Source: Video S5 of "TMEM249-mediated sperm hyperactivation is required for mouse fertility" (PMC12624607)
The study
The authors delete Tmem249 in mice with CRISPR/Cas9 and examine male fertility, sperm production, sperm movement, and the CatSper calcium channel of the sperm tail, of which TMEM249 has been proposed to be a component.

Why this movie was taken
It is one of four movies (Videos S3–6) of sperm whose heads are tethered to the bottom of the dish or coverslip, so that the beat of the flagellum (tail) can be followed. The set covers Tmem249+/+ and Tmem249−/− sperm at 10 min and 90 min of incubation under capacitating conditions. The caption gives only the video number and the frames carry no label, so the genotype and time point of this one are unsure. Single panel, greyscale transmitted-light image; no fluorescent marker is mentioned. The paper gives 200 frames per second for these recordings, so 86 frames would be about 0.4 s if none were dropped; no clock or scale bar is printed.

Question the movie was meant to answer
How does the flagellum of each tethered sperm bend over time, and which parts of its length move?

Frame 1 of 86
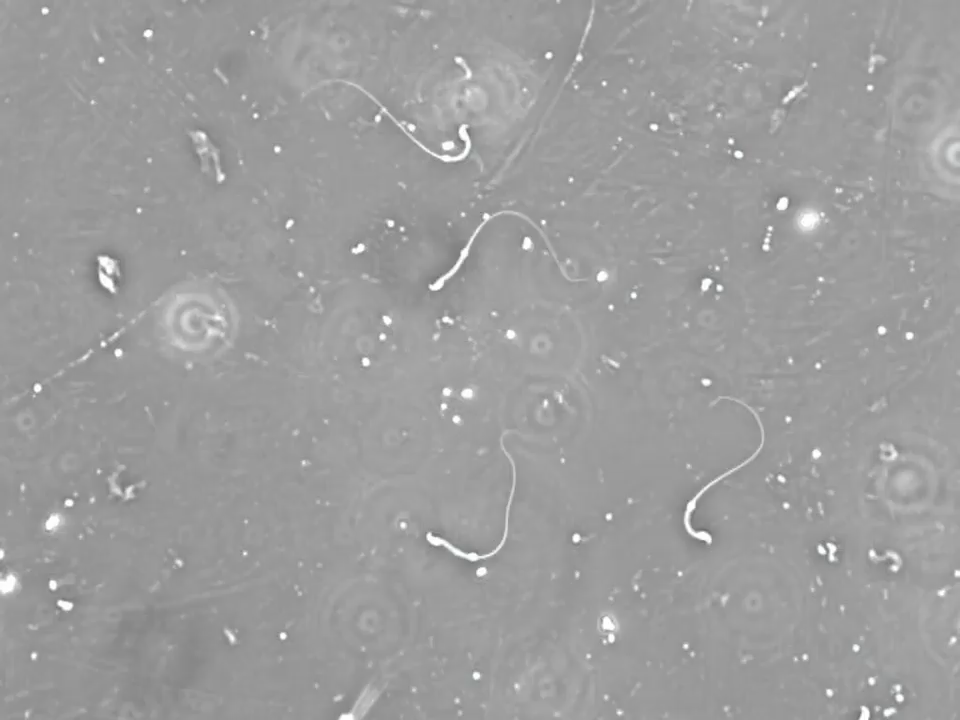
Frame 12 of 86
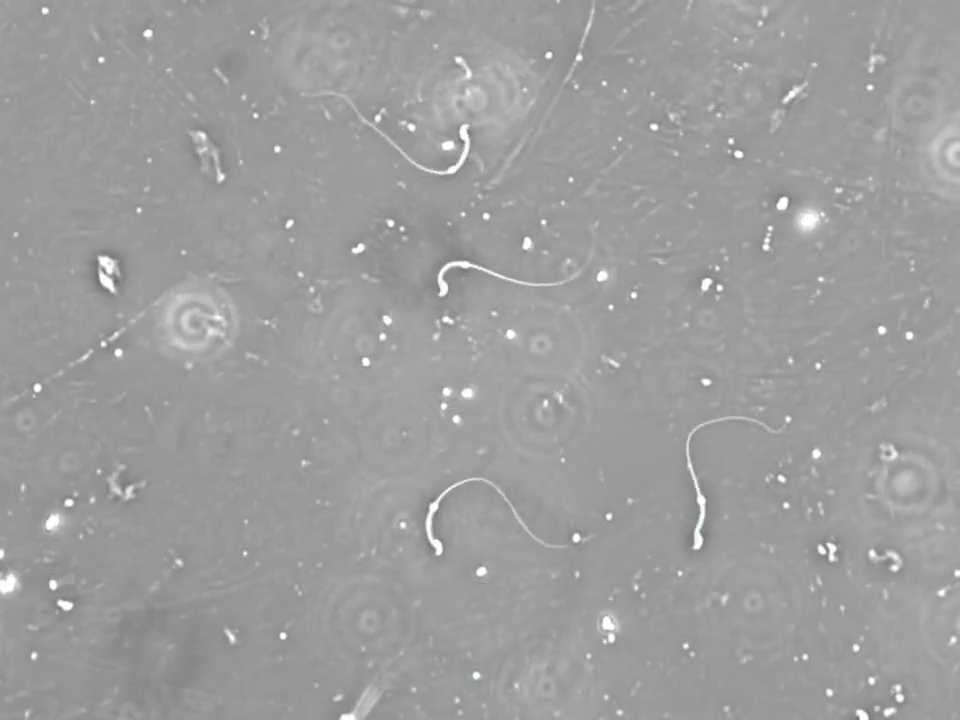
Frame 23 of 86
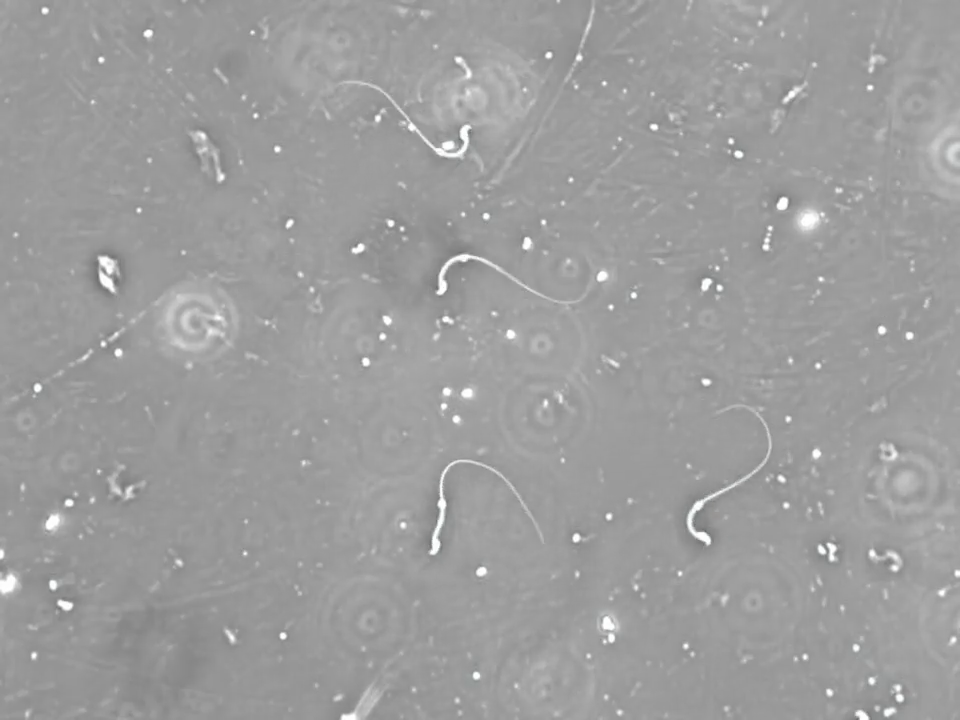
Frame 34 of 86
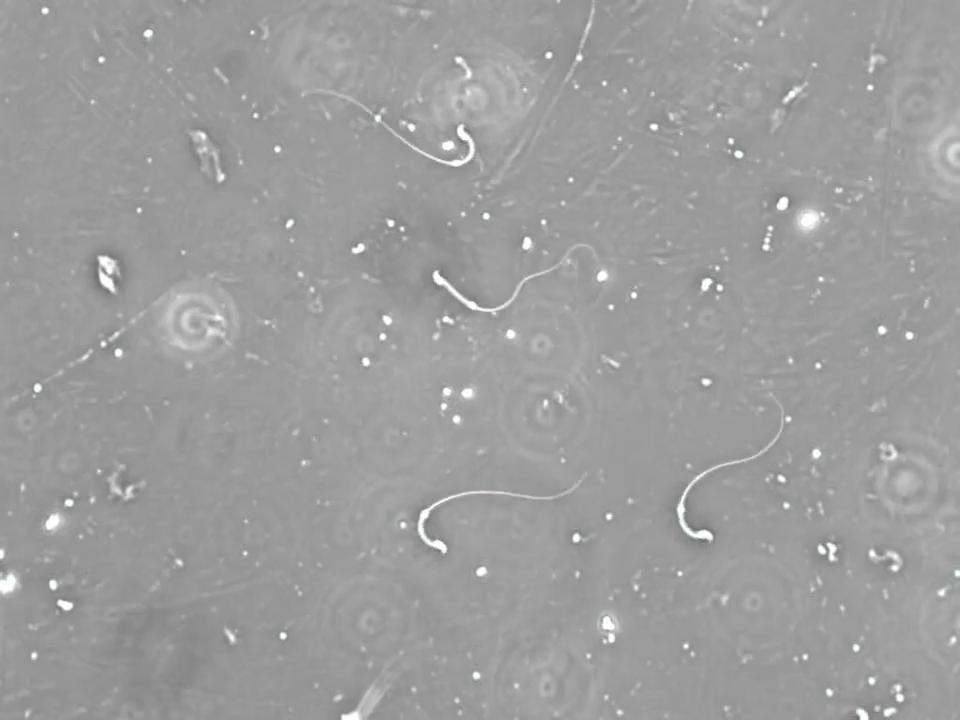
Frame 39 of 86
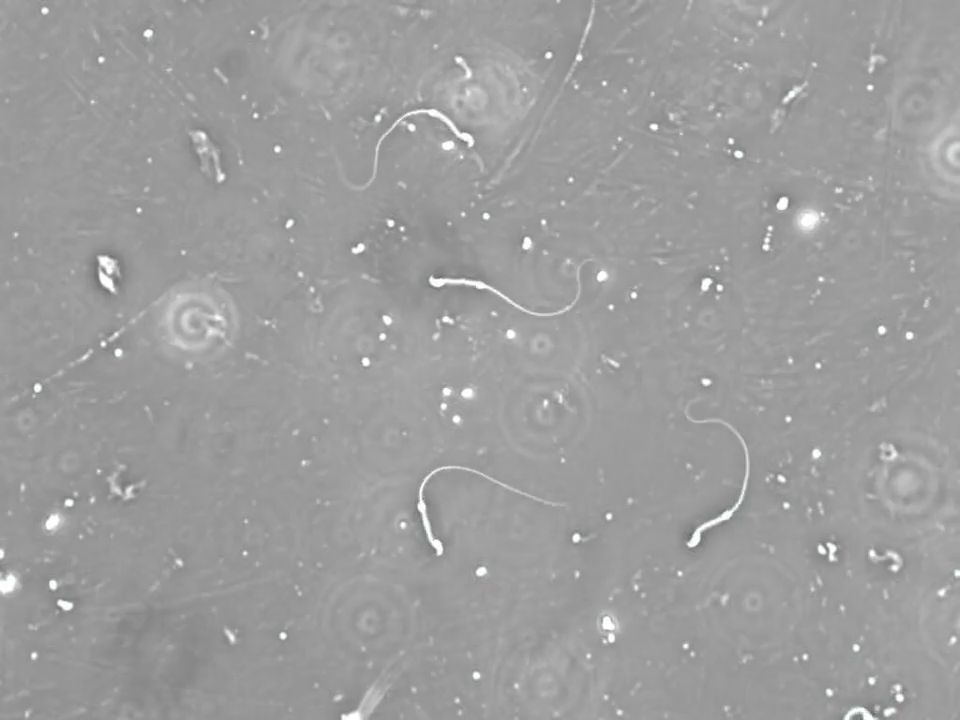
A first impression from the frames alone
The unusually long first cycle coincides with the tail tip lying against a stuck particle. Seen: the distal tail crosses or ends at an immobile bright particle in frames 8-10. In the sheet frames from 12 to 20 the tip stays close beside it while the rest of the tail changes shape slowly, then it moves clear by 22-23, just before the fast reversal at 25. In later cycles the tip does not return there and the cycle shortens from about 25 frames to 16-18. Inference: a transient snag or weak adhesion at the tip may have delayed the first reversal. If so, a load at the far end can postpone switching at the midpiece, as mechanical-feedback models of dynein control would allow. The notes explain the delay only by internal dynein state, ATP or the head tether. Chance overlap, or a particle in another plane, is possible.

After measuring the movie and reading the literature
Long sperm beat: no sustained tip snag seen
One tethered sperm makes one unusually slow tail beat while its tip is near a stuck speck, but tail and speck overlap in only 4 of those frames and the tip slides off freely, so a lasting snag is unlikely, although a brief touch cannot be excluded.

What cannot be shown comes first. No contact was applied or removed, depth is unknown, and there is one event in one cell, so the cause of the slow beat is untested. Two of my own tests did not come out cleanly; they are given below.

A sperm held by its head swings its tail to and fro. The lower-left cell makes one slow swing, and the first reader asked whether the tail tip had caught on a stuck speck and delayed reversal at the base.

The slow swing is real, in 1 of 4 cycles. Midpiece turning points at frames 1-2, 26, 44, 62 and 77 give at least 24-25 frames, then 18, 18 and 15. The bend is held for 14 frames against 6, 8 and 6 later. The tail truly overlies the speck, in frames 8-11.

A lasting snag is not supported. In frames 10-14 the tip slides back along its own axis off the speck; from frame 12 clear background separates them, and no part of the tail is pinned. The outer tail also overlaps some particle in all four cycles of this sperm, for 4 frames in the long one and 2, 4 and 4 in the ordinary ones. Those particles and beat phases are not matched.

Some measurements favour the first reader. The tip stays in an 8-pixel circle for 10 frames against 3 in later cycles, although the rest of the tail is slow too. The midpiece curvature relaxes at frame 20, before the tip leaves at 22, but the midpiece as a whole swings only at 24. Across four cycles relaxation precedes departure or coincides with it, while the swing coincides or follows. This order neither proves nor excludes a release effect.

A second sperm has 2 of 7 cycles of 14-15 frames against 9-10, again with the midpiece held. It shows that long holds recur, but it is no contact-free control: its tail overlaps specks in 7 of 7 cycles, for 60-86% of frames in long cycles and 67-100% in ordinary ones, and in its first long cycle two neighbouring specks are overlapped for longer than usual.

In three other tethered movies no case was seen, but tip distance was not tracked. The source paper overlays one beat cycle per condition and does not discuss this. Tip-loaded cilia change frequency only slightly, and beat intervals fluctuate in an alga.

My reading: an irregular beat with chance proximity, about 75%; tip contact of any kind, about 12-15%.

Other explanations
A. Sustained snag or weak adhesion of the tip delays midpiece switching: about 7%. For: unique tip dwell, overlap in frames 8-11, kink at frame 19, midpiece swing 2 frames after tip departure. Against: gap in frames 12-25, free axial sliding, no pinned point; 1 event in 1 cell.

B. Brief touch in frames 8-11 perturbs that beat: about 8%. For: it comes just as the hold starts. Against: distal overlap with other particles for 2-4 frames in 3 of 3 later cycles without prolongation; not matched for particle, phase or depth.

C. Change of beat state, or the first cycle being cut at the start of the file: about 8%. Intervals shorten over the record (at least 24, 18, 18, 15) while the midpiece angle rises. Not separable from chance with 4 cycles.

D. Duplicated frames: about 2%. Against: the lower-right sperm keeps 6-9 frame intervals throughout. Frames 1-2 are nearly alike (difference 0.42). Dropped frames cannot be excluded but would shorten cycles.

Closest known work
Nearest for the claim: PMC6197291 (passages read), isolated tracheal cilia with a bead at the tip, free or in an optical trap. Same: load at the tip. Differs: controlled load; amplitude falls and beat frequency only slightly differs; cilia, not sperm.

Nearest for the explanation kept: PMC7616081 (passages read), Chlamydomonas interbeat intervals fluctuate, and recovery from transient hydrodynamic forcing is measured. Same: irregular intervals. Differs: organism, and statistics over many beats.

PMC8159377 (passages read): tethered mouse sperm, about 50 cycles each; no tip obstacle in the passages read.
PMC4354980 (passages read): transiently tethered mouse sperm, head attachment, beat frequency little changed on release.
PMC10063217 (passages read): curvature-threshold switching model.

Left as new: nothing established; only an untested possibility of tip contact delaying reversal in sperm.

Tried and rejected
Particle displacement on contact: none above 0.06 px SD. Pinned arclength: none. Frame duplication: rejected by the regular lower-right sperm. Order of events, which I first took as strong evidence against a snag: downgraded to undecided after testing 4 cycles. Upper-left sperm as a contact-free counterexample: withdrawn, as it overlaps particles in 7 of 7 cycles. Double-length cycles in mmc4: dropped; for cell f the frames show a reversal missed by the peak finder, cell b looks the same on its trace. Intervals in mmc5, mmc7 and the central main-movie cell are too noisy to use. The distal kymograph of the upper-left sperm is corrupted where its tail crosses particles; overlap counts there rest on the same tracing and are approximate.

